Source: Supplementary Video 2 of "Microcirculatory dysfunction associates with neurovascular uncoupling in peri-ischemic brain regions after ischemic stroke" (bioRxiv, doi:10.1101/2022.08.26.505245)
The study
The authors block one branch of the middle cerebral artery for about 1 h by single-vessel photothrombosis (Rose Bengal plus a focused green laser) in female C57BL/6 mice with chronic cranial windows, and follow cortical blood flow before, during and after the occlusion.

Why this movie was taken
To follow individual capillaries over time in the peri-ischemic cortex of awake, head-fixed mice. It is label-free optical coherence tomography angiography: contrast comes from moving red blood cells, so bright lines are vessel segments with moving cells. Left panel: baseline, before occlusion; right panel: 3 h after reperfusion, same mouse. According to the methods, each series is 90 consecutive angiograms over about 10 min (0.167 Hz, about 6 s each), field 600 × 600 µm, shown as maximum intensity projections over 90 µm within 210-390 µm depth. No clock or scale bar is visible in the frames seen. Orange arrows in some frames were added by the authors; the caption does not explain them.

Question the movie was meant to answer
How do capillary perfusion and its stability over minutes compare between the two time points?

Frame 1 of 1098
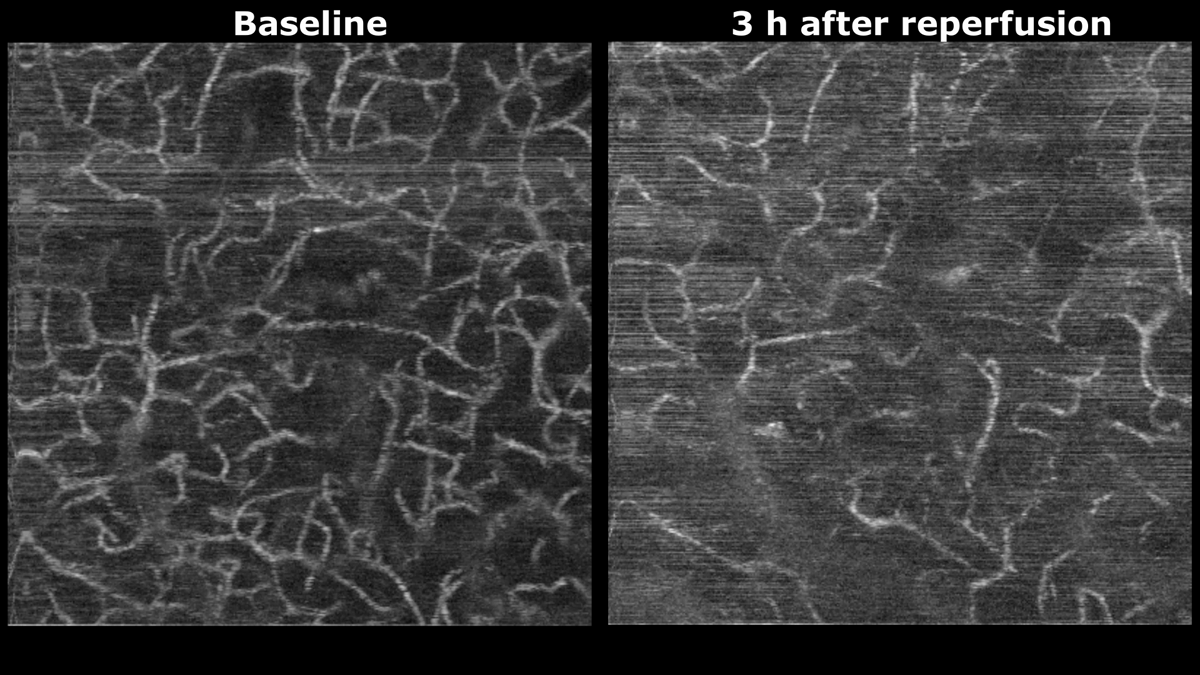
This is the capillary bed of the mouse cortex, a mesh of endothelial tubes wrapped by pericytes, fed by penetrating arterioles and drained by ascending venules. Capillaries here are about as wide as a red cell, so cells pass in single file. Neurons store little oxygen. The mesh's loops offer detours, but in awake mice some single-capillary stalls alone are enough to make the local tissue hypoxic, and most stalls in such recordings are brief (PMC12340613). The experiment asks whether reopening the upstream artery restores this flow, and whether each segment holds it over minutes.

At baseline, moving red cells trace a dense, largely connected network. Three hours after reperfusion, the same tissue, recognisable by the branching vessel at left and the forked trunk at right, carries detectable flow in far fewer segments; many are isolated pieces, and the close-up shows wide areas between them with no traceable capillaries. Some flow has therefore persisted or returned, but capillary perfusion is incomplete. Lodged leukocytes, pericyte constriction, swollen endothelium, microthrombi or low arteriolar pressure could each explain this; the contrast cannot separate them. Missing segments may still exist, holding stationary or very sparse cells, and the stronger streaky background, probably partly motion, could hide weak flow. One angiogram cannot distinguish lasting stalls from brief ones.

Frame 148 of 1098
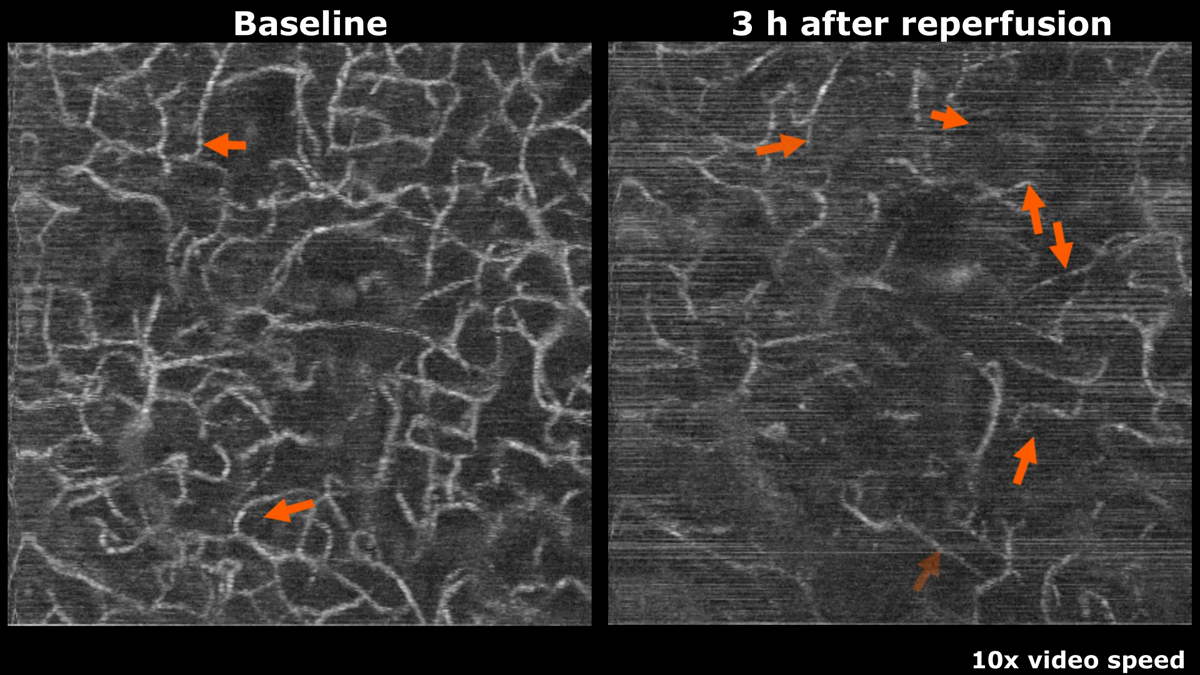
After reperfusion, red-cell flow is intermittent as well as sparse: individual capillaries lose and regain moving cells over what is probably about a minute. Near the top of that field, a slanted capillary carries flow, loses its signal, then regains it, while its neighbour drops out and returns at different times. The arch bridging to the next vertical capillary also comes and goes. Because neighbours change out of step while the forked trunk stays perfused, local stalls explain this better than motion or a general loss of sensitivity, although motion bands obscure some moments. The baseline mesh stays nearly complete, with only a couple of segments marked.

Some gaps in the first view were therefore pauses in open tubes; others stay dark throughout. Such quick recovery argues against fixed clots in these segments. Leukocytes or stiff red cells probably lodge and release under weak driving pressure, perhaps where pericytes or swollen endothelium narrow the lumen, and each stall may reroute cells at branch points.

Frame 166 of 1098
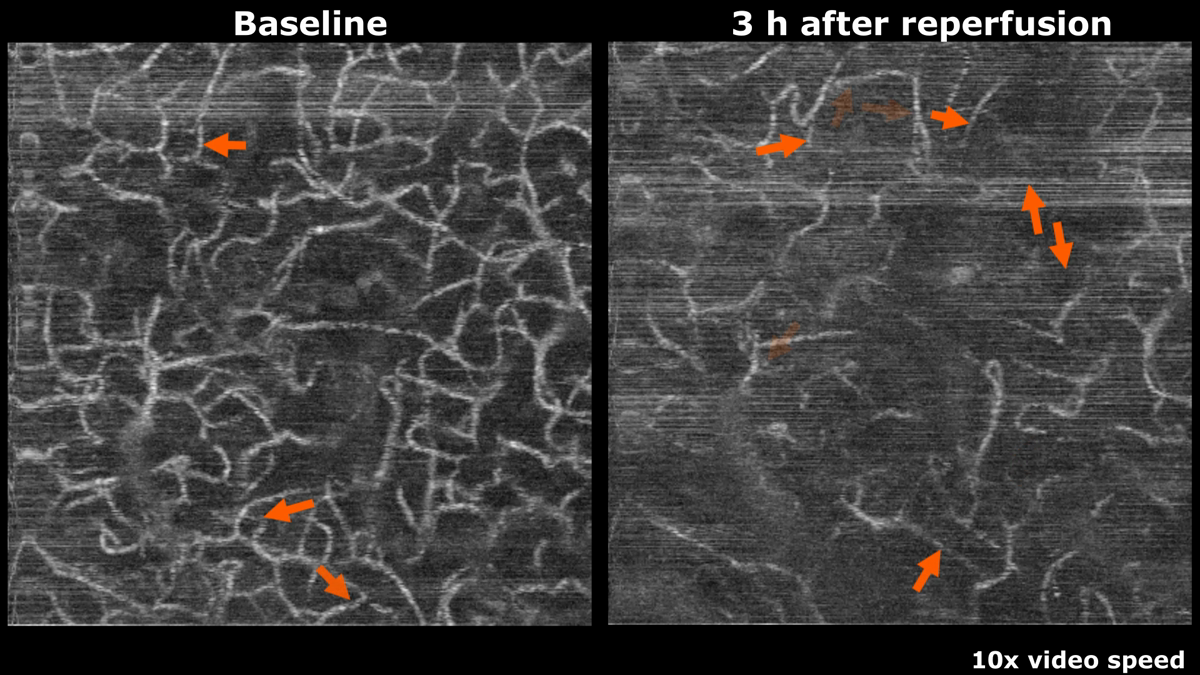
Red-cell traffic in the reperfused bed switches in both directions within a single imaging step, probably about 6 s. At the top, the arch refills and the vertical capillary it meets, patchy before, carries cells along its full length, while the slanted capillary on the arch's other side was already perfused and stays so. Beyond the vertical capillary, a short oblique segment also fills. Beside the forked trunk, a hooked capillary fills out and joins the curved one above it. At the same moment, the long oblique capillary that reached toward the trunk loses most of its length, and a lower oblique segment fades. Loss of the curved segment above is less certain, because a motion band crosses it.

Because gains and losses coincide, driving pressure is probably not rising or falling across the whole bed. Plugs may be releasing in some branches and lodging in others, perhaps diverting cells between them, but red cells may also be so sparse that a slow capillary is sometimes sampled empty. The rest of the interval seems to repeat the same angiogram, so it says nothing about duration. The baseline mesh stays largely continuous, though another segment is now marked.

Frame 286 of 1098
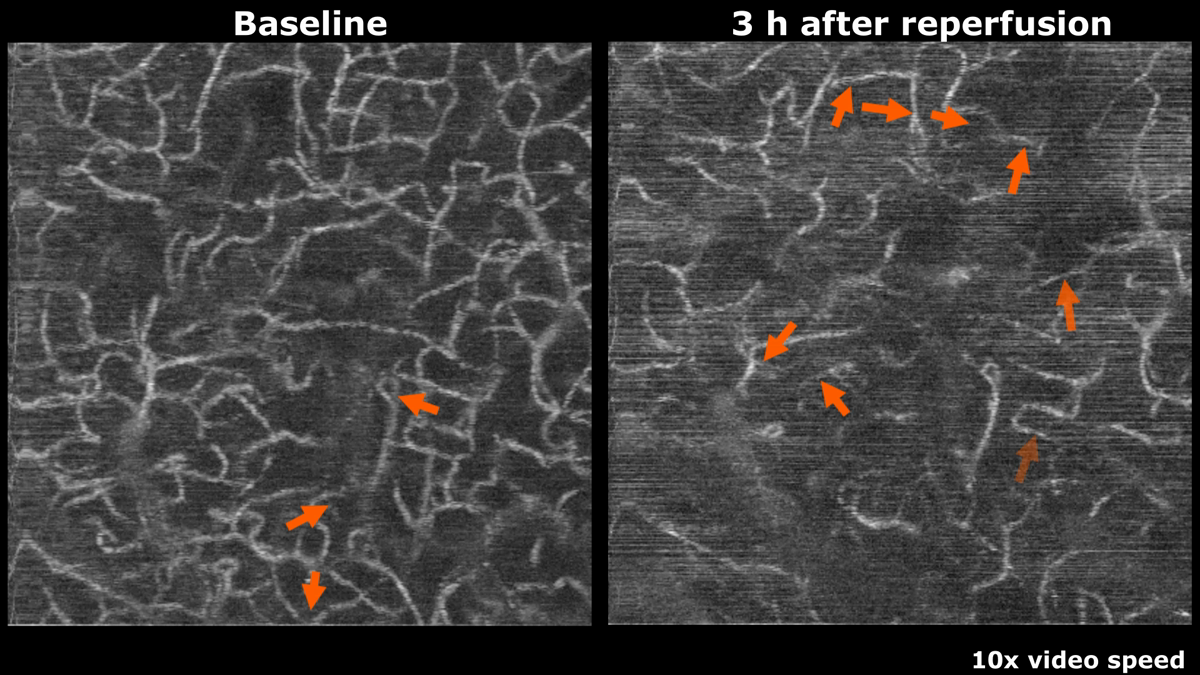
Red cells leave and re-enter linked capillaries together after reperfusion, and the same route fails repeatedly. The arch and the vertical capillary it feeds or drains empty together, stay dark for two angiograms (probably about 12 s), refill together in the next one, empty again for two more, and then refill. The adjoining slanted capillary keeps its flow throughout, so lost sensitivity is unlikely. Segments in series share one current, so a single plug could silence both. Two failures within about 40 s hint at a lasting weakness, perhaps a narrowed lumen or low pressure drop, that lets passing leukocytes or stiff red cells lodge.

The long oblique capillary follows its own timetable. It is dark during the first failure of the arch, reaches the trunk again as the arch refills, and then keeps its flow through both the second failure and the second recovery. Simple exchange of flow between these two routes therefore does not fit; each probably has its own local obstruction or cell supply. Other gaps still show no flow. At baseline, the marked segments change while most of the mesh stays perfused, consistent with scattered, brief stalls in a network with detours.

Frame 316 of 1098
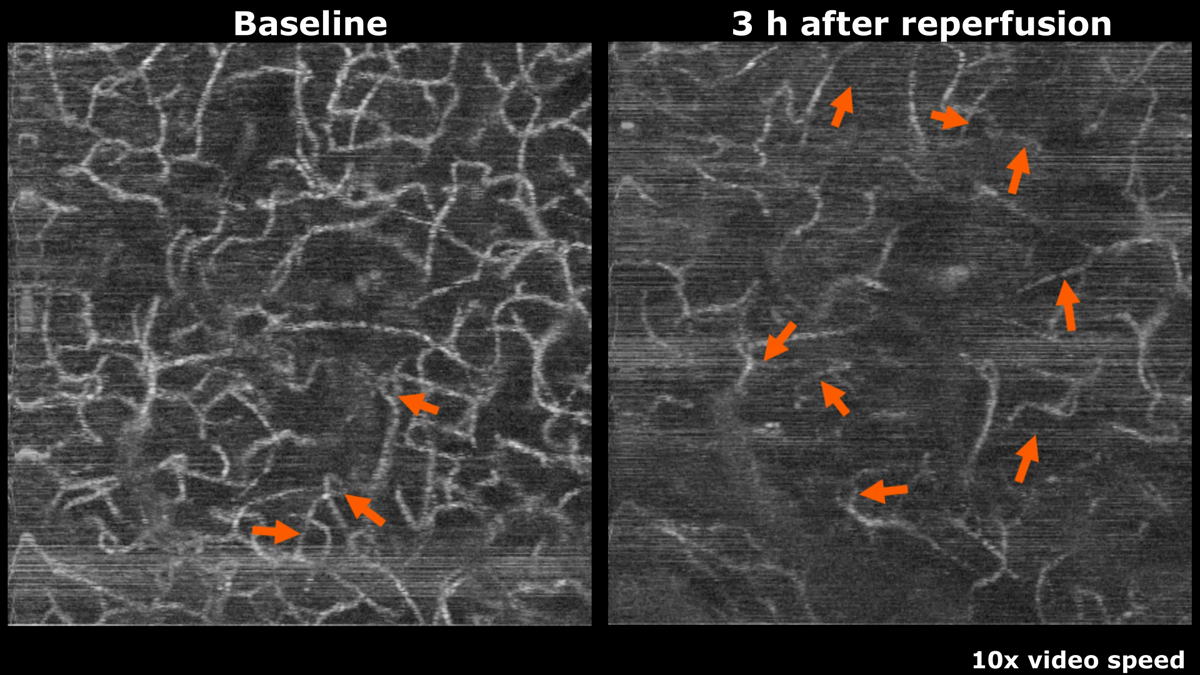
Red cells stop crossing the arch while the vertical capillary it meets keeps its flow, so my earlier reading that one plug could silence both in series is incomplete. The vertical capillary must have another inlet or outlet, and this block probably sits within the arch itself.

The long oblique capillary carries cells to the trunk, goes dark in a single angiogram, probably about 6 s, and then largely returns. It carries flow together with the arch, both are dark together, and then it refills while the arch stays empty, which again argues against simple exchange between those two routes. Lower down, a short isolated segment gains a faint continuation toward the nearby branched vessel. The hooked capillary fills further along and then loses its far bend.

The loop-topped capillary between them stays perfused, so these changes are local. Transient plugs or sparse red cells at weak pressure both remain plausible. At baseline, the mesh stays largely continuous, and only small segments around one loop are newly marked.

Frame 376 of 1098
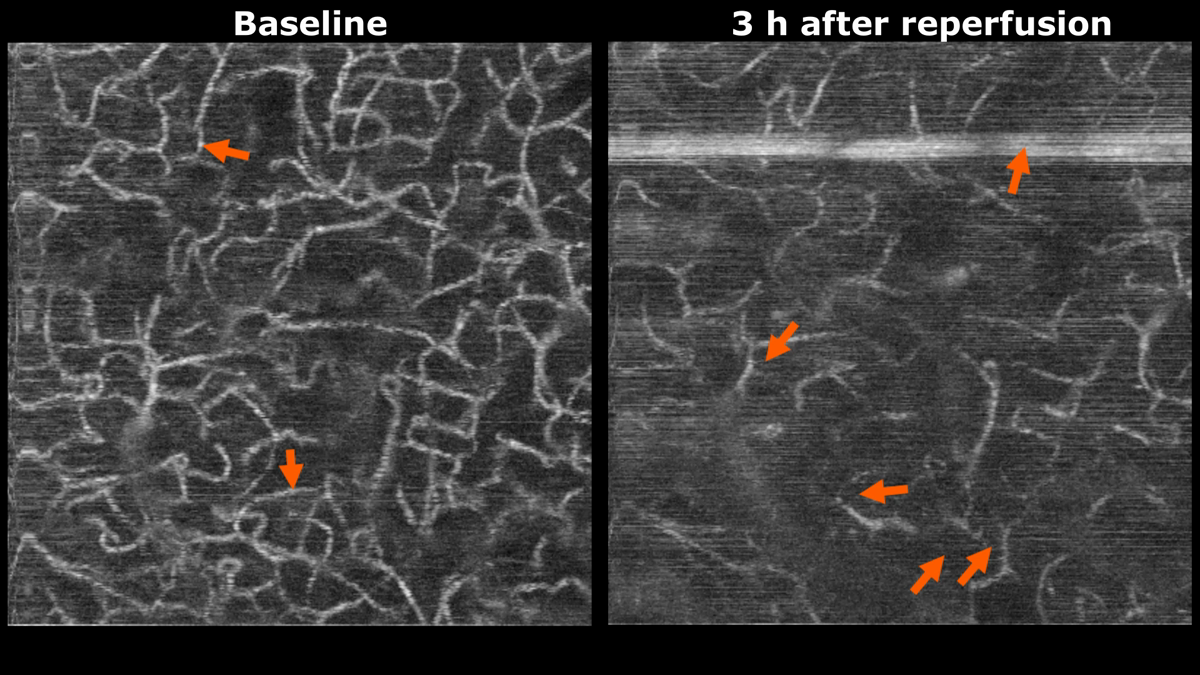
Red-cell flow after reperfusion fails stepwise along one route, probably within about 12-18 s. The long oblique capillary first carries cells to the trunk. Its trunk end then empties while the rest still connects to a short bent branch beneath it, and by the end most of the oblique capillary is dark although the branch stays perfused. The branch may therefore have its own inlet or outlet, with the first block nearer the trunk; the motion band lies elsewhere and cannot explain this loss.

Lower down, the continuation from the isolated segment is also lost, leaving that segment and part of the branched vessel. The hooked capillary beside the loop-topped one regains its far bend and mostly keeps it, with brief gaps. At the top, the arch refills and then thins away over successive angiograms while the vertical capillary holds. These repeated local failures still fit transient plugging or very sparse cells at low pressure. Other gaps remain dark. At baseline, the marked sites change but the mesh stays largely continuous, so brief interruptions there leave most routes open.

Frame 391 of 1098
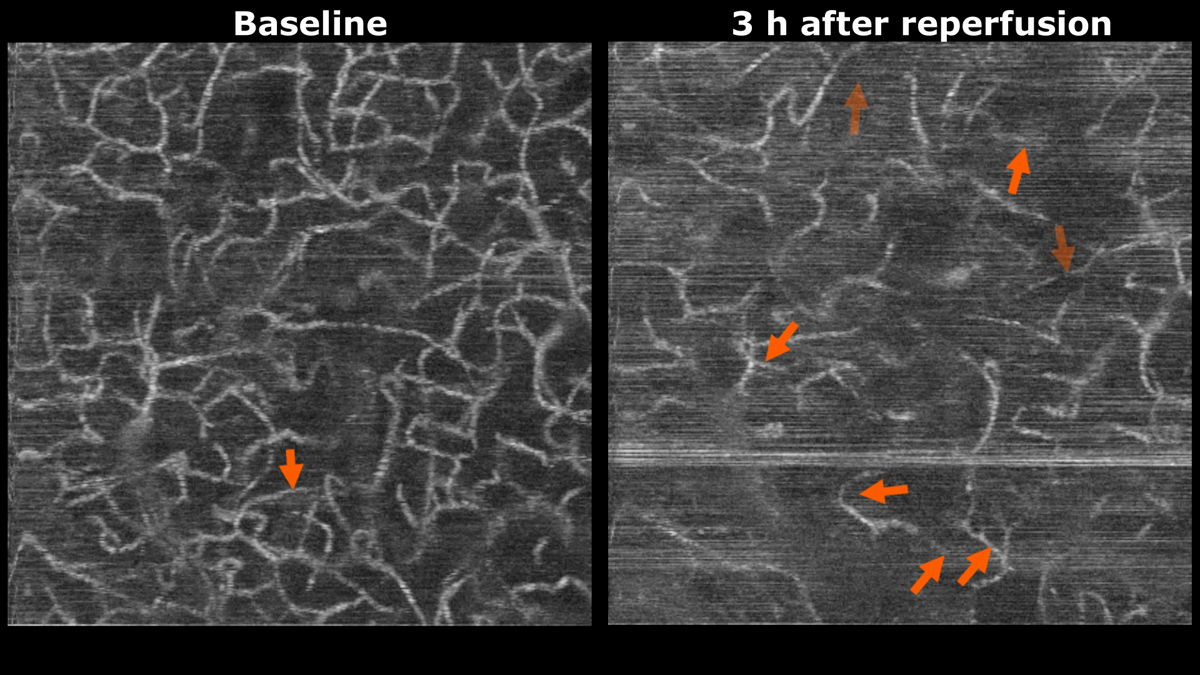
Red cells re-enter the long oblique capillary within one imaging step, probably about 6 s, so the reperfused bed is regaining flow piecemeal. Mostly dark before, it carries cells again from the trunk well into its former path. That speed fits a temporary plug letting go in an open tube better than a fixed clot or slow pericyte relaxation, although a few red cells arriving after a sparse stretch would look similar.

Lower down, the branched vessel now joins more continuously toward the loop-topped capillary. The arch beyond the slanted capillary shows no traceable flow, while the slanted capillary and the vertical one stay perfused, which again places a block within or beside the arch. The motion band has moved, so vessels newly visible near the top may simply have been hidden, and the tail of the hooked capillary cannot be judged, although its far bend carries cells.

At baseline, one marked site is no longer flagged and the mesh remains largely continuous.

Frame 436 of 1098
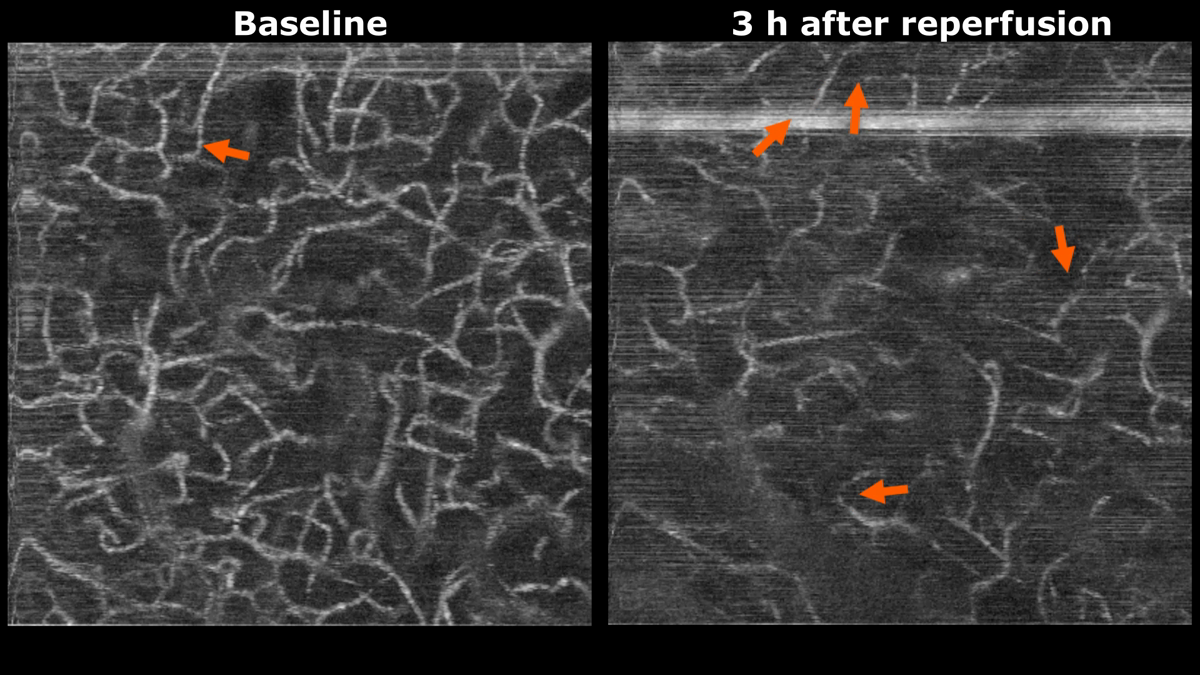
Red-cell traffic in the reperfused bed keeps switching, with some links opening and closing on successive angiograms, probably about 6 s apart. The arch opens fully, empties, and then shows only a faint trace at its vertical end. The long oblique capillary first joins the bent branch, then goes dark. Cells next reach that branch by its own upper link from the trunk, while the length of the oblique capillary beyond this junction stays empty. The two therefore share a supply at the trunk but can stall separately, so a block within the oblique capillary itself, or cells taking the other exit, is likelier than loss of the common inlet. Cells so sparse that chance decides which capillary shows signal remain possible.

Beside the branching vessel at left, a horizontal capillary stays perfused. Lower down, an oblique segment now joins the branched vessel. The loop-topped capillary stays perfused, while wide areas remain without detectable flow. A motion band hides part of the slanted capillary, so its lower bend cannot be judged.

At baseline, the marked site moves but the mesh remains nearly complete.

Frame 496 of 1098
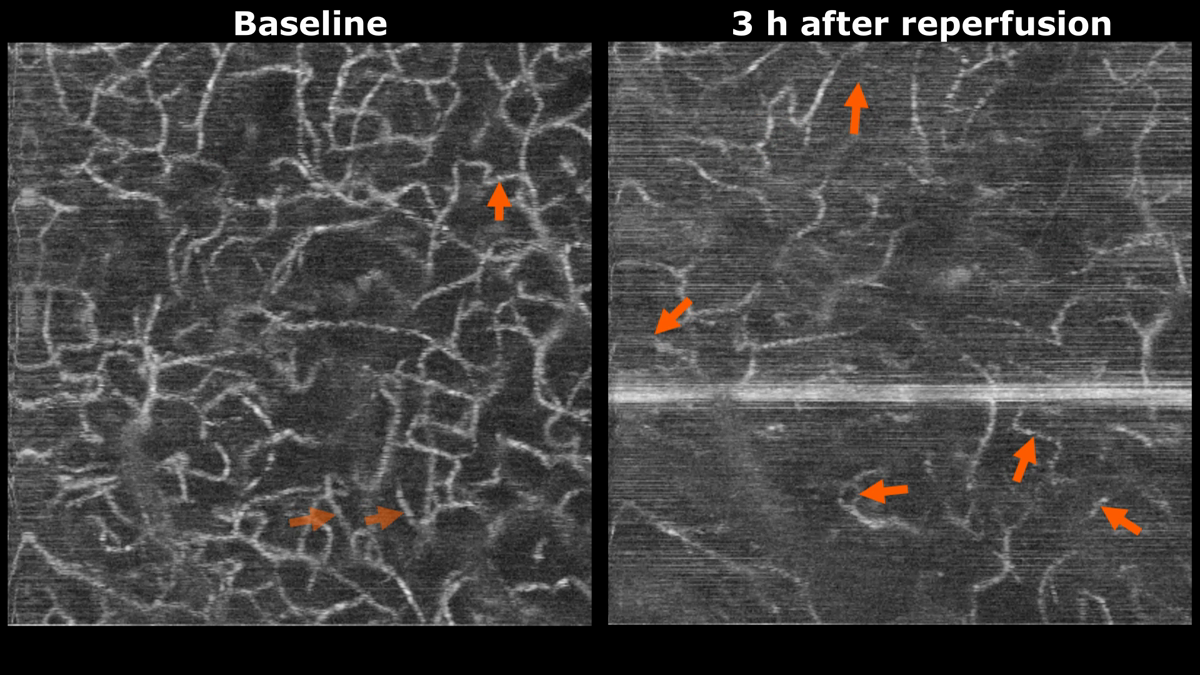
Red cells are changing which branches they take after reperfusion, and each new path is brief. The zigzag segment beside the loop-topped capillary carries cells up to the curved branch above it, then nearly empties within one step, probably about 6 s, as that branch shows fuller flow. Part of the zigzag, with a tail below it, soon returns. This fits cells being diverted between outlets, although sparse cells sampled by chance could look the same. The long oblique capillary shows a similar switch. At first cells pass from the trunk into the bent branch while the oblique stays dark; it then fills from the trunk over much of its length in a single angiogram and fades in the next. Its lumen was therefore passable, and the stall of about 20-30 s was reversible.

The arch carries clear flow to the vertical capillary, then empties within one step while the vertical capillary stays perfused; again the block is probably local. The slanted capillary recovers better, its lower bend now joining its neighbour. The oblique link to the lower branched vessel is no longer traceable.

At baseline, the marked sites move but the mesh stays nearly continuous.

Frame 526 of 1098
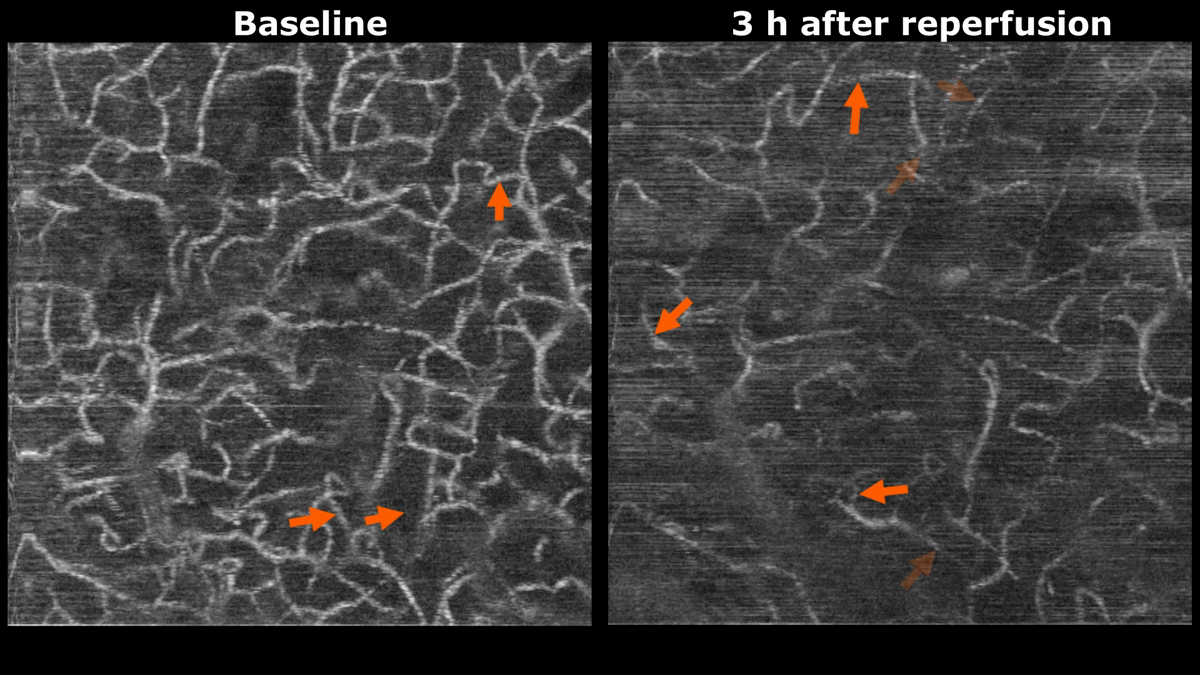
Red cells reopen a longer path through the reperfused bed, beside the forked trunk. The upper curved branch fills while the zigzag below is nearly empty. By the next new angiogram, probably about 6 s later, flow extends from a side branch near the trunk through the curve into the zigzag. Because curve and zigzag now carry cells together, my idea that they compete as outlets is weakened; they can act in series, perhaps after a plug releases or local pressure rises.

The arch also refills and keeps its flow across two angiograms, so its lumen was still passable. The long oblique capillary becomes more traceable from the trunk. Recovery is not general: the link to the lower branched vessel appears and then breaks, and a short segment below the trunk fades. The motion band has cleared, so newly visible vessels along its former path may not have restarted.

At baseline, a short marked capillary seems to lose flow while its neighbours stay perfused, consistent with an isolated stall in a well-connected mesh.

